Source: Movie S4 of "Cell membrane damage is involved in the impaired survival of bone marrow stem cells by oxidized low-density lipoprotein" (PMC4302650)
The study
The authors culture rat bone marrow multipotent adult progenitor cells (MAPCs) with oxidized low-density lipoprotein (ox-LDL), a lipoprotein naturally present in human blood, and test its effects on the cells and their plasma membrane, with or without the antioxidant NAC or rhMG53, a recombinant human membrane repair protein.

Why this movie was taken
It is one of four live dye-entry films (PBS control; ox-LDL; ox-LDL + NAC; ox-LDL + rhMG53). This is the ox-LDL (10 µg/ml) + rhMG53 (at its EC50) condition; cells were treated for 24 h, rinsed with Tyrode's solution and mixed with FM1-43. Green is FM1-43, a membrane-impermeable dye described as becoming fluorescent when it enters injured cells and binds cellular lipids. Single confocal panel, live cells, imaging started immediately after dye mixing, 4.1 s per frame, 100 frames (about 6.8 min). No clock or scale bar is visible in the two frames supplied.

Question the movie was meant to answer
How much FM1-43 enters cells given ox-LDL together with rhMG53, in which cells, and how does this change over the recording?

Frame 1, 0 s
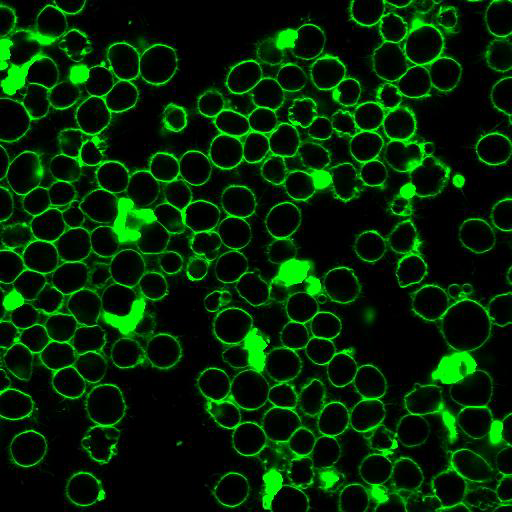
These are rat bone marrow MAPCs, seen as round cells packed in loose clusters, each bounded by a plasma membrane that normally keeps FM1-43 out. The dye slips into the outer lipid leaflet and fluoresces there but cannot cross an intact bilayer, so a sound cell is a thin ring around a dark interior. A breach lets dye reach the abundant internal membranes, and the cell body lights up. Ox-LDL damages MAPC membranes, and related work suggests a direct action partly independent of reactive oxygen species (PMC6933383). In muscle, MG53 tethers to phosphatidylserine on vesicles and the inner membrane face and helps build a repair patch; protein added from outside is thought to find wounds through the same lipid (PMC8240287). The test is whether rhMG53 keeps ox-LDL-treated cells sealed.

At the start, most cells exclude the dye: their rims are labelled and their interiors dark. Rim label therefore marks membrane, not injury. A minority of about 20 bodies are already bright, several shrunken or irregular and wedged between intact neighbours. Two of them, one in the left cluster and one beside the largest right-hand cell, still enclose a dimmer core. They probably are cells that died or lost their barrier before imaging, though some could be debris or lipid aggregates. A few other cells have ragged, blebbed edges or faint interior haze, suggesting stress or early leakage. New entry should appear as dark interiors brightening; this frame alone cannot show protection by rhMG53.

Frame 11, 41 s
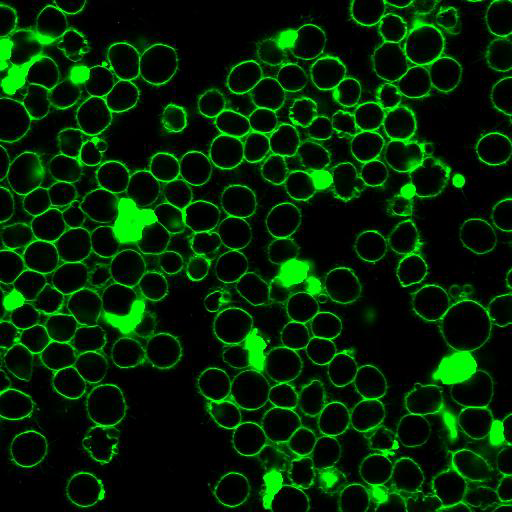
Dye is still moving into cells that had already lost their barrier, while the sealed cells keep it out: their interiors are as dark as at the start. The two bright bodies with dim cores fill from the edges inward. The one beside the largest right-hand cell is full within about 20-25 s and the one in the left cluster within about 35 s. FM1-43 probably binds outer cytoplasmic membranes first and reaches the centre last; the core may be the nucleus. Since both bodies were mostly full when recording began, these times cover only the last stage of entry.

A large cell of the left cluster has a bright patch at one edge that broadens into softer haze, but its deeper interior does not brighten, so a local leak and out-of-focus glow are both possible. A neighbour of the filled left body keeps a similar haze on one side. Nearby, ragged membrane has rounded into a small bleb. Cells touching the filled bodies otherwise stay dark, so leakage is cell by cell. This film alone cannot credit that to rhMG53.

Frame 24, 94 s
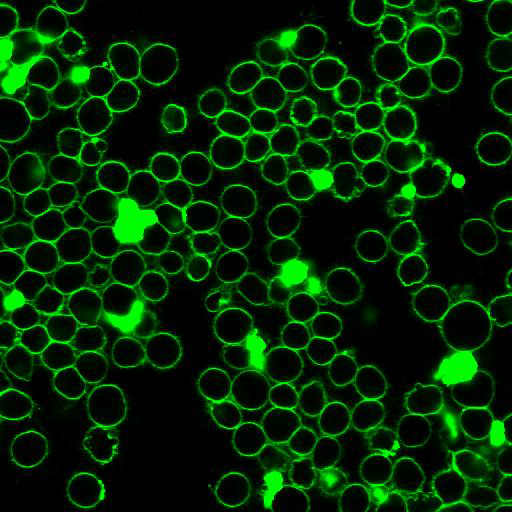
Fast dye entry is over: the early filling involved cells that were already open, and no sealed MAPC suddenly loses its barrier over these 53 s. Almost every ring keeps a dark interior, even where it presses against a filled body, and rim label dims by a few per cent rather than building up. The outer leaflet has therefore probably come close to equilibrium with the dye. Uptake across the population is barely detectable, with typical interior signal up by only about a sixth. A cell at the right edge beside the largest cell and one in the crowded lower-right group gain the first faint interior haze, which could be a slow leak, endocytosis or a small focus change.

The large cell in the left cluster still has haze along one edge, but it has faded and softened rather than swept across the cell. This makes out-of-focus glow, or a leak that has stopped, more likely than progressive entry. The filled bodies do not grow, and several smaller ones begin to dim at their cores.

The absence of abrupt filling fits rhMG53 keeping membranes sealed, but also a population with few active wounds.

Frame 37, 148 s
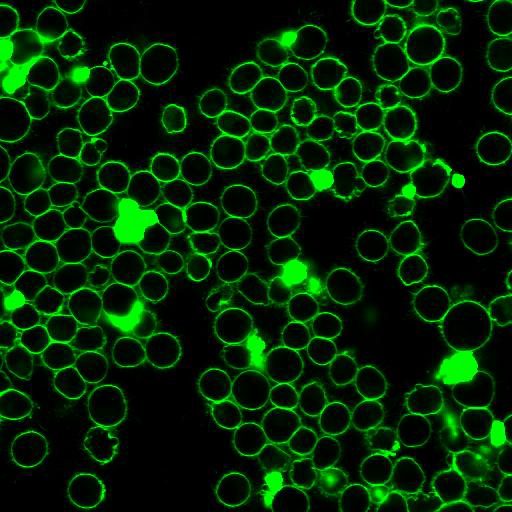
A slow loading of dye becomes detectable in the MAPC population, although no sealed cell fills abruptly. More than half of the dark interiors brighten slightly over these 54 s, and the typical interior now holds about 1.4 times its starting signal, still far dimmer than its rim. The gain is clearest in the cell at the right edge beside the largest cell, with a start in one upper central cell. Because rims dim slightly over the same interval, the gain is not a general brightening of the image. Endocytosis of labelled plasma membrane or very small leaks could produce it; a slow focus shift may add to it.

Rings pressed against filled bodies still enclose dark interiors, so toxic spillover from a dead cell to its neighbours is unlikely on this timescale. The edge haze in the large left-cluster cell fades a little further, arguing against continuing entry there.

The hazy cell in the crowded lower-right group gains brighter patches, and a small bright body emerges beside it. Dye may be reaching its internal membranes, but nearby filled bodies soften at the same time, so movement through focus contributes. Ragged cells and small blebs change outline slightly without their cells filling, so surface remodelling does not by itself mean an open breach. Whether rhMG53 repaired these membranes or they were never breached remains unresolved.

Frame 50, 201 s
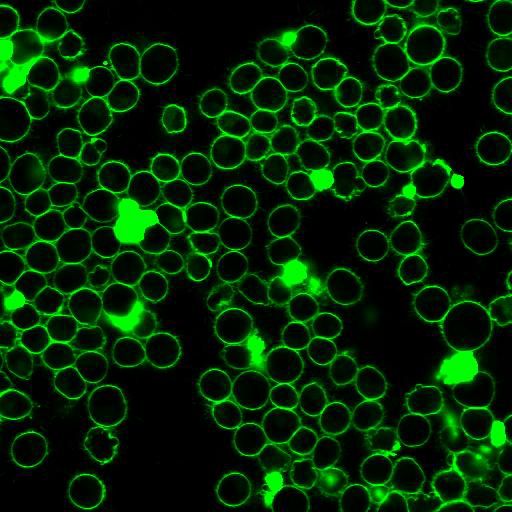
Dye keeps entering many MAPCs slowly, while none fills abruptly. About two thirds of the dark interiors gain a little label over these 53 s, and the typical one reaches about 1.6 times its starting signal. A few go further: the right-edge cell beside the largest cell, one upper central cell and a neighbour of the hazy lower-right cell develop patches or a peripheral crescent around a dark area that is probably the nucleus. That pattern places dye on cytoplasmic membranes inside the cell, as expected from endocytosis or a small leak, and is hard to explain by glow from neighbours. The two bodies that filled early were mostly full at the start, so they do not time a small wound; dark or dim interiors argue against fresh large wounds only.

The hazy cell in the crowded lower-right group gains modestly without whole-body filling. Its bright patches become more distinct and shift position, probably because labelled internal membranes move or the cell rolls slightly through the focal plane. The elongated bright body nearby softens further, which also favours some movement or focus change. Ragged, blebbed cells stay mostly unfilled, so their altered surfaces still hold most of the dye out. Slow entry without large wounds is consistent with rhMG53 protection but does not show active repair.

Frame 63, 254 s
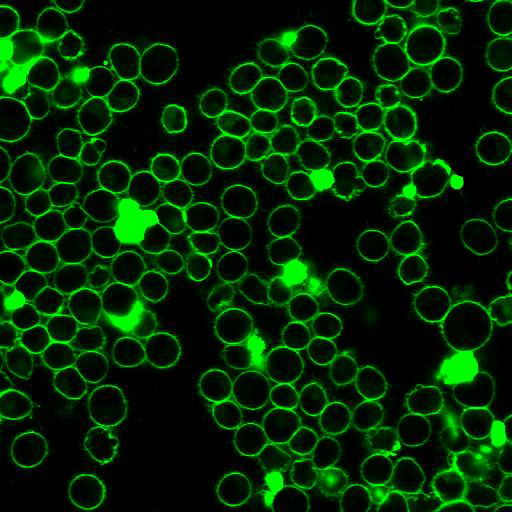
The MAPC population continues to take up dye slowly: more than four fifths of the dark interiors brighten slightly over these 53 s, and the typical one now holds about twice its starting signal. No cell fills abruptly and no new bright body appears, so the split between fully open and other cells still dates mainly from before or at dye mixing. The second, slower component is accumulating during the recording.

It is uneven. The upper central cell and the crescent-bearing neighbour of the hazy lower-right cell gain most, with patchy label on one side and a dark, probably nuclear, area on the other. A cell beside a filled body in the upper left also gains an internal patch. Such patches could be endocytosed membrane or dye from a small persistent leak spreading over organelles; the film does not separate them. The hazy lower-right cell itself gains only slightly while its internal patches shift, so it is not filling like an open wound.

Ragged and blebbed cells still hold dark or only faintly hazy interiors. With no new large wound opening, the film gives no repair event to watch, and rhMG53's contribution depends on comparison with ox-LDL alone.

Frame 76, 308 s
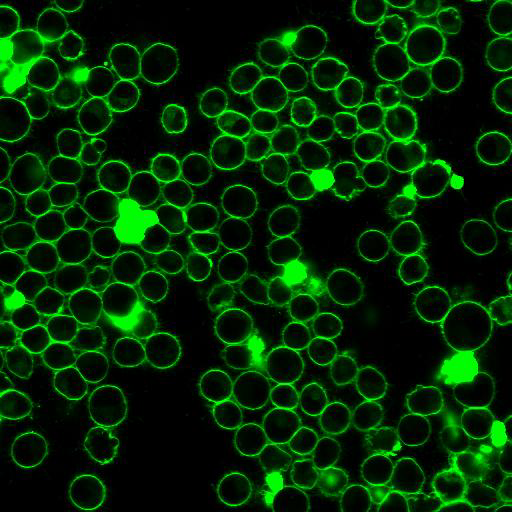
Slow dye loading goes on and becomes easier to see in individual MAPCs, although none fills abruptly over these 54 s. The typical interior reaches a little over twice its starting signal, and about 20 of 135 cells that began dark now hold distinct internal patches, up from seven. The upper central cell and the crescent-bearing lower-right cell keep brightening around areas that stay dark, probably nuclei. This fits dye spreading over cytoplasmic membranes, by endocytosis or a small leak. Cells without patches remain much darker inside than at their rims. Because FM1-43 binds the outer leaflet reversibly, the persistent rims suggest dye is still available outside, so weak interiors reflect limited entry rather than exhausted dye.

The haze in the large left-cluster cell is no stronger, so it does not behave like an open wound. The hazy lower-right cell brightens somewhat beside the small bright body near it, so slow entry and out-of-focus glow both remain possible there. Ragged cells hold their outlines, but one in the upper central group gains granular interior label.

The cells had 24 h of treatment before rinsing and dye mixing, so wounds that rhMG53 helped close during that time would now look like cells never injured. Protection could therefore appear as fewer filled cells at the start, slower loading during the film, or both.

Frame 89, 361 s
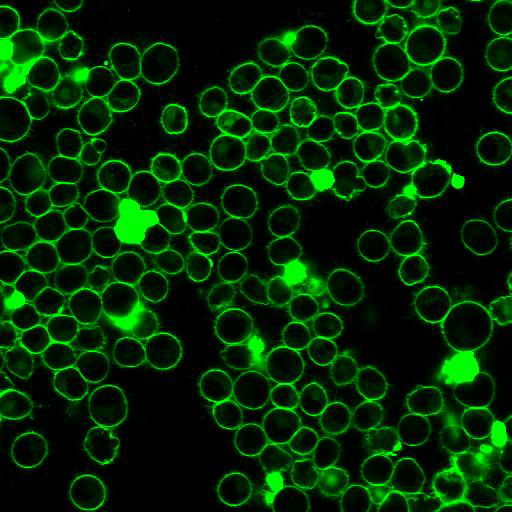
Internal membranes of many MAPCs continue to collect dye: the typical interior is now about 2.5 times as bright as at the start, and about 34 of 135 initially dark cells carry distinct internal patches, up from about 20. Still no cell fills abruptly, and several cells touching filled bodies remain mostly dark, so dye is not spilling from dead cells into their neighbours.

One cell of the upper central group clearly brightens. A patch occupying one side of its cytoplasm gains about half again in intensity while a rounded area, probably its nucleus, stays dark. A focal shift alone does not explain such a steady gain. In histone-injured endothelial cells, FM1-43 likewise spreads from local hot spots over internal membranes and leaves the nucleus unstained (PMC12338662). Here endocytosis and a small leak both remain possible, and the rate is far below that of the bodies that filled first.

A small labelled spot also appears towards the end beside a sealed cell, near the filled body in the middle of the field and close to where a small ring-shaped vesicle lay early in the film. It may be that vesicle filling or returning to focus, or a membrane fragment; since the cell beside it stays largely dark, it is not evidence of a wound in that cell.

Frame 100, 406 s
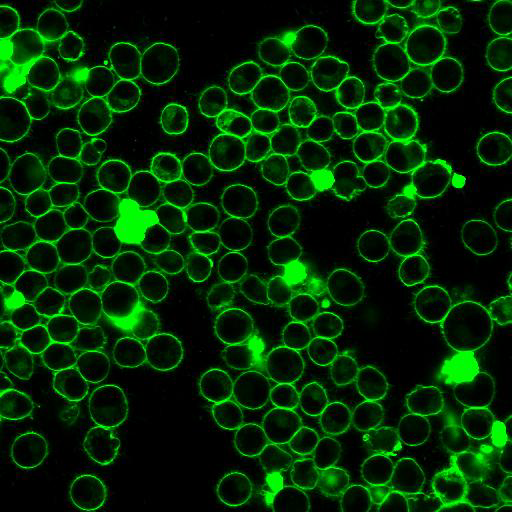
The MAPCs finish the recording without abrupt filling, but with more dye inside than at any earlier time. The typical interior ends at nearly three times its starting signal, still only about a tenth as bright as its rim, and about 46 of 135 initially dark cells carry distinct internal patches. The gain is strongest in the upper central cell and in a cell at the top of the left cluster, where label spreads through the cytoplasm around a dark, probably nuclear, area. Endocytosis or a slow leak could produce this; neither resembles the rapid final filling seen in the first half-minute.

The small labelled spot near the mid-field filled body brightens early and then stays put, while the adjacent cells remain mostly dark. It is probably a vesicle or membrane fragment. A faint, crumpled body becomes clearer below the left cluster, probably another piece of membrane coming into focus. A ragged cell in the lower-right group shows a small rounded bleb at its edge; its interior is hazy but does not fill.

Across nearly seven minutes, dye enters in two ways: strong filling of a minority, nearly complete within 40 s, and a weak, uneven gain in most other cells that becomes clear after about two minutes. Weak continuing entry fits protection by rhMG53, but only comparison with the ox-LDL-alone film can test that.

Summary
MAPCs exclude FM1-43 while their plasma membrane is intact, so sealed cells appear as labelled rims around dark interiors. An open membrane admits dye to abundant internal lipids. At 0 s, most cells were dark inside, while about 20 bodies among roughly 150 cells were already bright; some may be debris. Two of these bodies had dim cores that filled, one within about 20-25 s beside the largest right-hand cell and one within about 35 s in the left cluster, probably as dye reached deeper membranes.

No other cell filled abruptly, including cells pressed against filled bodies, but the population was not static. Interiors that began dark stayed so for about 40 s and then brightened slowly: the typical signal was about 1.4 times its start at 148 s, twice at 254 s and nearly three times at 406 s, when it was still only about a tenth of the rim. Distinct internal patches spread from one of 135 measured cells at 148 s to about 46 by the end, often beside a dark area that is probably the nucleus. Rims dimmed by about 10-15%, so this is not overall brightening. Endocytosis or small leaks are the likeliest causes; rim label also widened slightly inward late, so focal drift may contribute. The film shows no identifiable wound being repaired, and rhMG53 itself is not visible.

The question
The movie answers much of it. Strong dye entry is confined to a minority of bodies, nearly all bright at 0 s and full by about 40 s (frames at 0, 20 and 41 s). The remaining cells gain dye weakly and unevenly, detectably from about 94-148 s and continuing to 406 s, most in one upper central cell, a right-edge cell beside the largest cell and a crescent-bearing lower-right cell.

The companion films give this meaning. Typical interior signal rose from about 5 to 14 (of 255) here and from 5 to 15 in PBS, but from 7 to 36 with ox-LDL alone and from 5 to 27 with ox-LDL plus NAC, where many initially dark cells ended with bright cytoplasm around dark nuclei. Late entry with rhMG53 is therefore close to the PBS level, consistent with protection. The bright bodies present at the start, absent in PBS, are not obviously rarer than with ox-LDL alone, so no rescue of that group is shown. There is one film per condition, with different fields and crowding, and cells move more in some films; the exact dye amount is unreadable because the brightest bodies saturate. A later study of MAPCs also found less FM1-43 entry with rhMG53, and no significant change with NAC (PMC6933383).

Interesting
1. Several ragged cells become smoother, notably one in the upper left and one in the upper central group between 0 and 201 s, without filling in that period; another in the lower left stays ragged. Blebs may retract or be shed while the barrier holds. The upper central one later gains granular interior label, so a smooth rim does not guarantee no entry. Smoothing is fairly clear, its cause uncertain. Test with z-stacks, an actin reporter and annexin V, with and without rhMG53.

2. The slow component looks like the PBS baseline in size, so it may be ordinary membrane uptake rather than injury. The upper central cell is the strongest case, with a patch rising steadily from 94 s to 406 s beside a dark area, probably its nucleus. The gain is certain, its route is not. Test by dye washout, low temperature or dynamin inhibition, with a second impermeant dye, in PBS and rhMG53 cells.

3. Some bright bodies fade or become granular, including one beside the mid-field filled body and one at the bottom centre, which loses over a third of its signal by 201 s, far more than the rims. Bleaching alone is therefore unlikely unless it is faster there; dead cells may be losing dye or membrane, or sinking out of focus. Test with z-stacks, lower illumination and a DNA-binding death dye.

